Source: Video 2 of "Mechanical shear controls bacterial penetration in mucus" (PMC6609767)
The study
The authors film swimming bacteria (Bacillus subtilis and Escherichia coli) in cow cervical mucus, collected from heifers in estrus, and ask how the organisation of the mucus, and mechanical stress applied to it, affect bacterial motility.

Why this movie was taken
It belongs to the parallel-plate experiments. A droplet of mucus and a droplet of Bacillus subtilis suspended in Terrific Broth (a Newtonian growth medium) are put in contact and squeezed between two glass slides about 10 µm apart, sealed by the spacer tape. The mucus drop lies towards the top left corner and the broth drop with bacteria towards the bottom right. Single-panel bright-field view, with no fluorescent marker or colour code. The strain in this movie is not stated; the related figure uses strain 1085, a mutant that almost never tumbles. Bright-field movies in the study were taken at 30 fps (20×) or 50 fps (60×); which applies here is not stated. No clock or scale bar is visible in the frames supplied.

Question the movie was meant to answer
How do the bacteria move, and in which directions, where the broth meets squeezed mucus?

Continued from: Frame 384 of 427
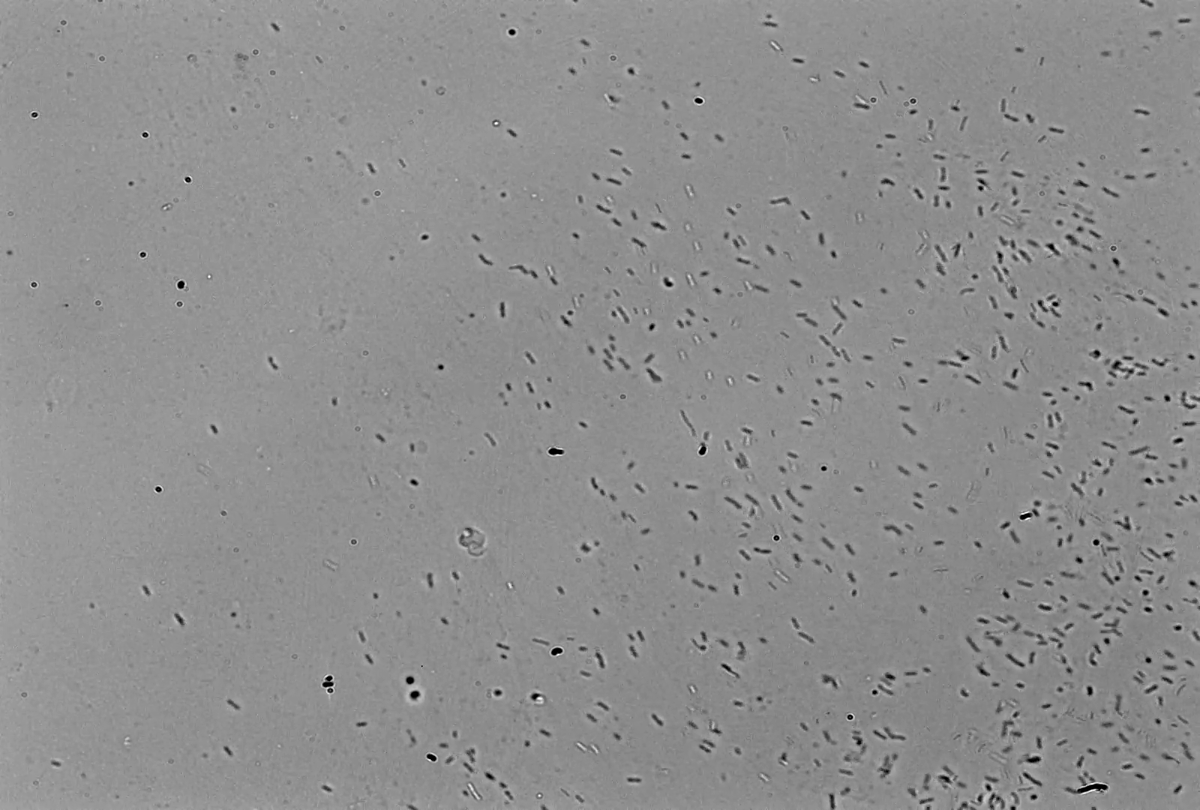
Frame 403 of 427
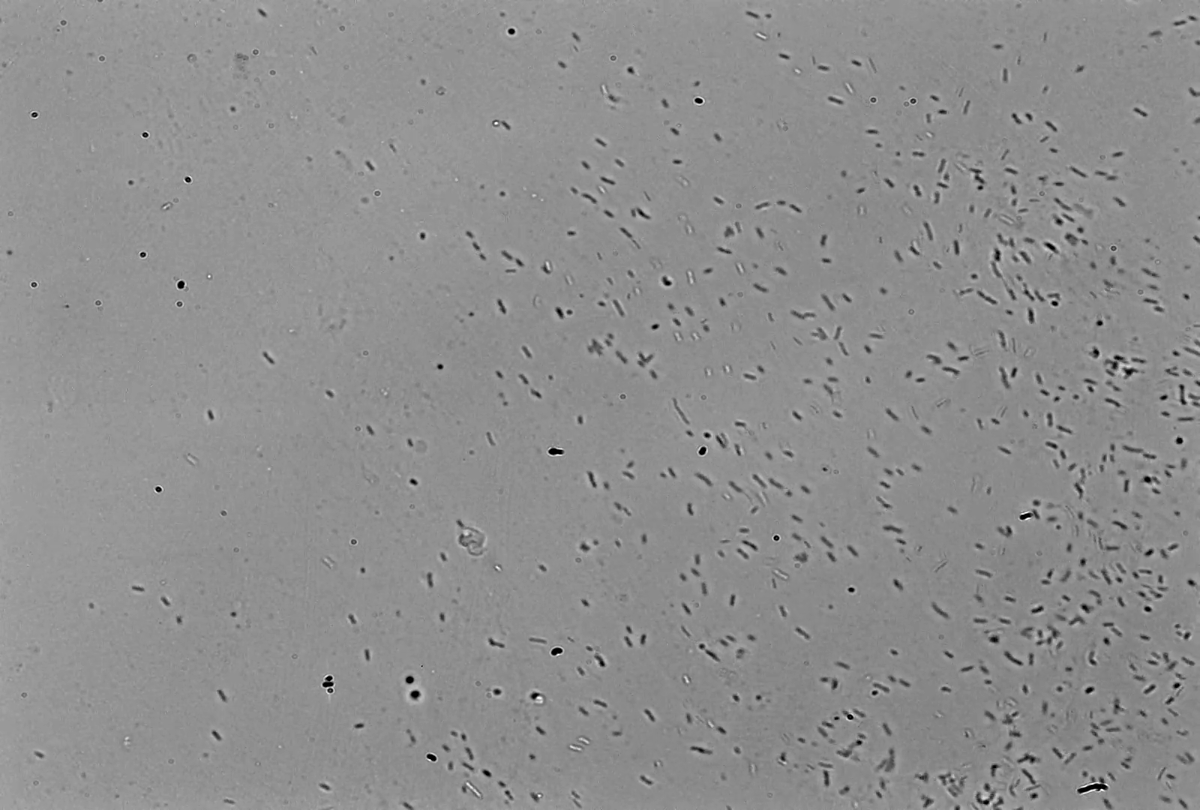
The bacteria continue into the mucus at uneven speeds, mostly gaining about one body length, with several deep rods holding position and no clear reversals. The deepest pair behaves differently: the leader swings to a shallow orientation after a small advance, while its follower gains nearly two lengths and leaves a round spot at its old position, probably a particle or stuck cell it had overlapped. Another rod emerges at the mucus side of the large round body, so cells can evidently still slip over or under it.

Midway, the three rods of a short file now trace an arc, with the front cell bending away. A curved mucin strand could guide them, but so could following. Nearby, a loose file bunches into crossed rods, probably where leaders are held up.

Nearer the broth, rods collect around a fixed particle, while a long cell or doublet leaves the crowd and covers about two to three of its lengths into sparser territory. A steep file forms close by and then stays put, suggesting local hold-up even here.

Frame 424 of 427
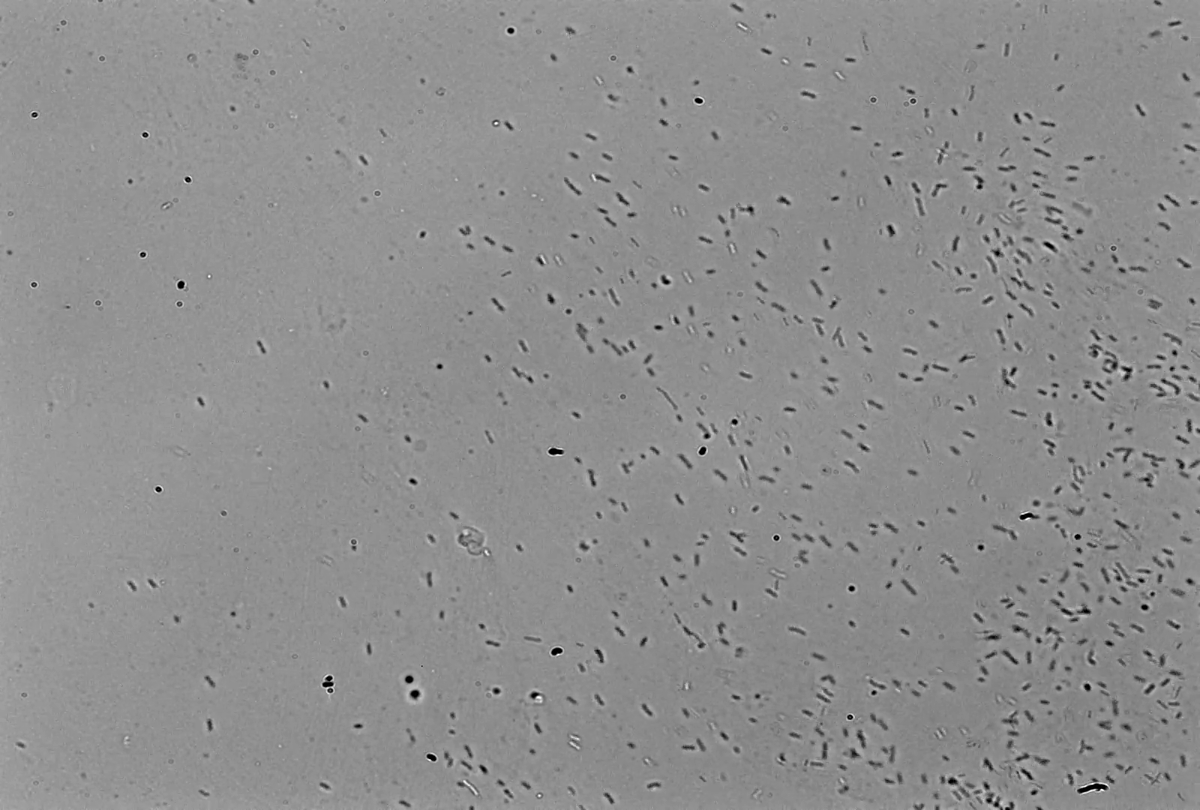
The deepest bacteria end the movie as they have swum throughout: into the mucus, with no clear reversals, mostly one to one and a half body lengths per interval. Hold-ups remain temporary for many cells. In the deepest pair, the follower gains over a length and draws beside its barely advancing leader, while the spot it left stays fixed. The rod at the large round body swims clear, and midway the crossed bunch opens into rods strung along the local heading.

Midway, though, traffic now runs both ways. A minority, about one moving rod in ten, swims back toward the broth, and two that have swung round in wide arcs gain about two and three lengths that way. Nearly half of all rods there hardly move. Inward travel is therefore not imposed on every cell.

Nearer the broth, a dark spot appears beside a fixed particle and then stays put, while an earlier spot is gone. That suggests some spots are bacteria tipping end-on or changing depth, though drifting particles could look similar.

Overall, shared headings and lengthwise advance fit an aligned, patchily resistant mucin mesh. Alignment remains an inference: rarely tumbling cells would also run straight, and crowding and the initial squeezing flow may have contributed to their order.

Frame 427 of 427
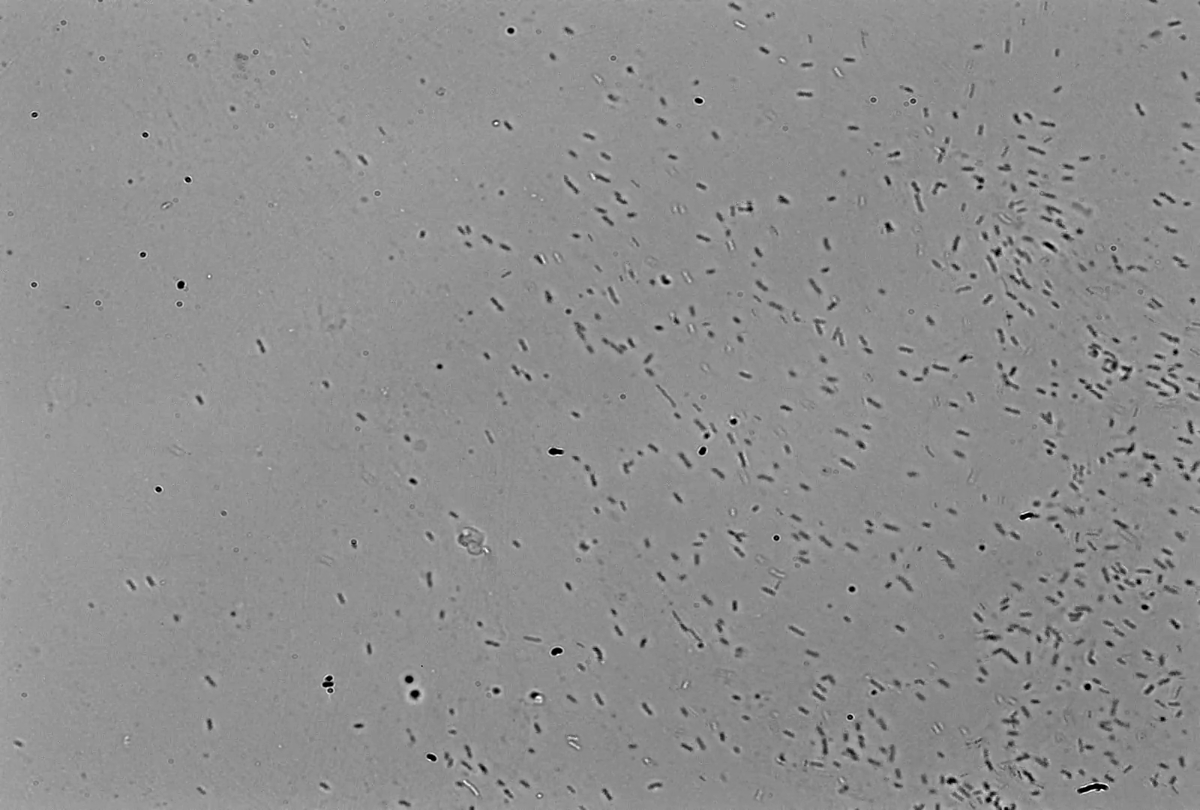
Over these last three frames the bacteria keep swimming into the mucus at their usual pace. The deep leaders gain only a fraction of a body length, in line with their earlier rate, and several rods do not move measurably. No reversals are visible, but this interval is too short to show a change in speed or guidance.

The faster change is in the crowded zone near the broth. The dark spot beside the fixed particle, which I said stayed put, fades within these few frames. That is quick for a stuck particle, so it was probably a bacterium tilted end-on that tipped or moved to another depth, though a particle leaving focus could look alike. Nearby, two rods joined end to end, or a doublet, bend more sharply while barely advancing. This fits a pair hinged at a septum and pushing against neighbours or a mucin obstruction. Both changes show that some bacteria still reorient here with little forward progress.

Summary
Bacillus subtilis* cells swim from broth into squeezed mucus, with rotating flagella pushing each rod along its axis. The mucin gel probably aligned under squeezing, and it appears to resist cells unevenly while favouring local axes. At frame 1, rods crowd the broth side and thin out into the mucus. By frame 43, leaders advance almost in parallel, and they typically gain one to one and a half body lengths per roughly 20 frames thereafter; the fastest cells near the broth cover over three. Rod-like objects in the deepest part of the field rise from about 7 to nearly 50 by the end.

Neighbouring cells differ clearly in progress. Pairs close up and separate, some rods tilt or pivot, and one deep rod makes almost no headway. Across the contact zone, rods that barely move rise from roughly one in five to one in three. From about frame 264, some midway rods turn back: outward swimmers grow from 1–2% to about 10% of moving rods there, while none was tracked in the deepest mucus. Near the broth, files and clusters keep forming and dispersing. The sequence lasts about 8.5–14 s if its frames match the stated recording rates. Drag differences and mucin alignment are inferred; unequal thrust, glass contact, crowding and earlier squeezing flow could contribute.

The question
Bacteria mainly swim lengthwise from broth into mucus. Deep in the mucus their headings stay within about 20° of each other in most intervals, and the mean heading turns by about 25° from one flank of the contact zone to the other, so paths converge toward the interior of the mucus drop. Frames 43 and 70 show this best; 143, 264, 344 and 427 show penetration continuing at uneven speed. Headings are less uniform in the crowded broth region, where about one moving rod in ten swims outward. The movie answers the directional question clearly for the leading cells, but only partly for the whole population and for the cause. Mucins are invisible, and this movie contains no unsqueezed comparison. Starting on the broth side also favours inward travel, so the movie does not establish a preference for mucus or chemotaxis.

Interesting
First, some midway rods reverse along their own axis. One halts and backs out (frames 250–285); another swims in steadily, stalls, slides back about two and a half lengths and then goes in again (frames 169–384). Others turn in wide arcs. Obstruction by mucin could trigger the reversals; jammed *E. coli* in swarms also escape by backing up (PMC7326100). I am confident of the reversals, less of the cause. Labelled flagella would show whether the bundle re-forms at the other end.

Second, my repeated "fixed particles" was too simple. Some specks never move and are probably dirt in the optics, so they cannot report flow. The large round body and many other particles creep toward the mucus by about one body length, and one nearer the interface by more than three, while a few deep in the mucus creep the opposite way (frames 1–427). Slow residual flow or gel relaxation that differs with depth could cause this; it is too small to explain the leaders' advance. The long-stalled rod creeps much like the round body, so mucus rather than glass may hold it. Track embedded beads at known depths, without bacteria and with killed cells.

Third, close partners alternate between advancing and halting (frames 223–264), and rods tilt more than their paths turn (frame 344). Patchy mucin resistance could explain this, but so could thrust changes or glass contact. Confidence is low to moderate; image labelled flagella alongside mucins.

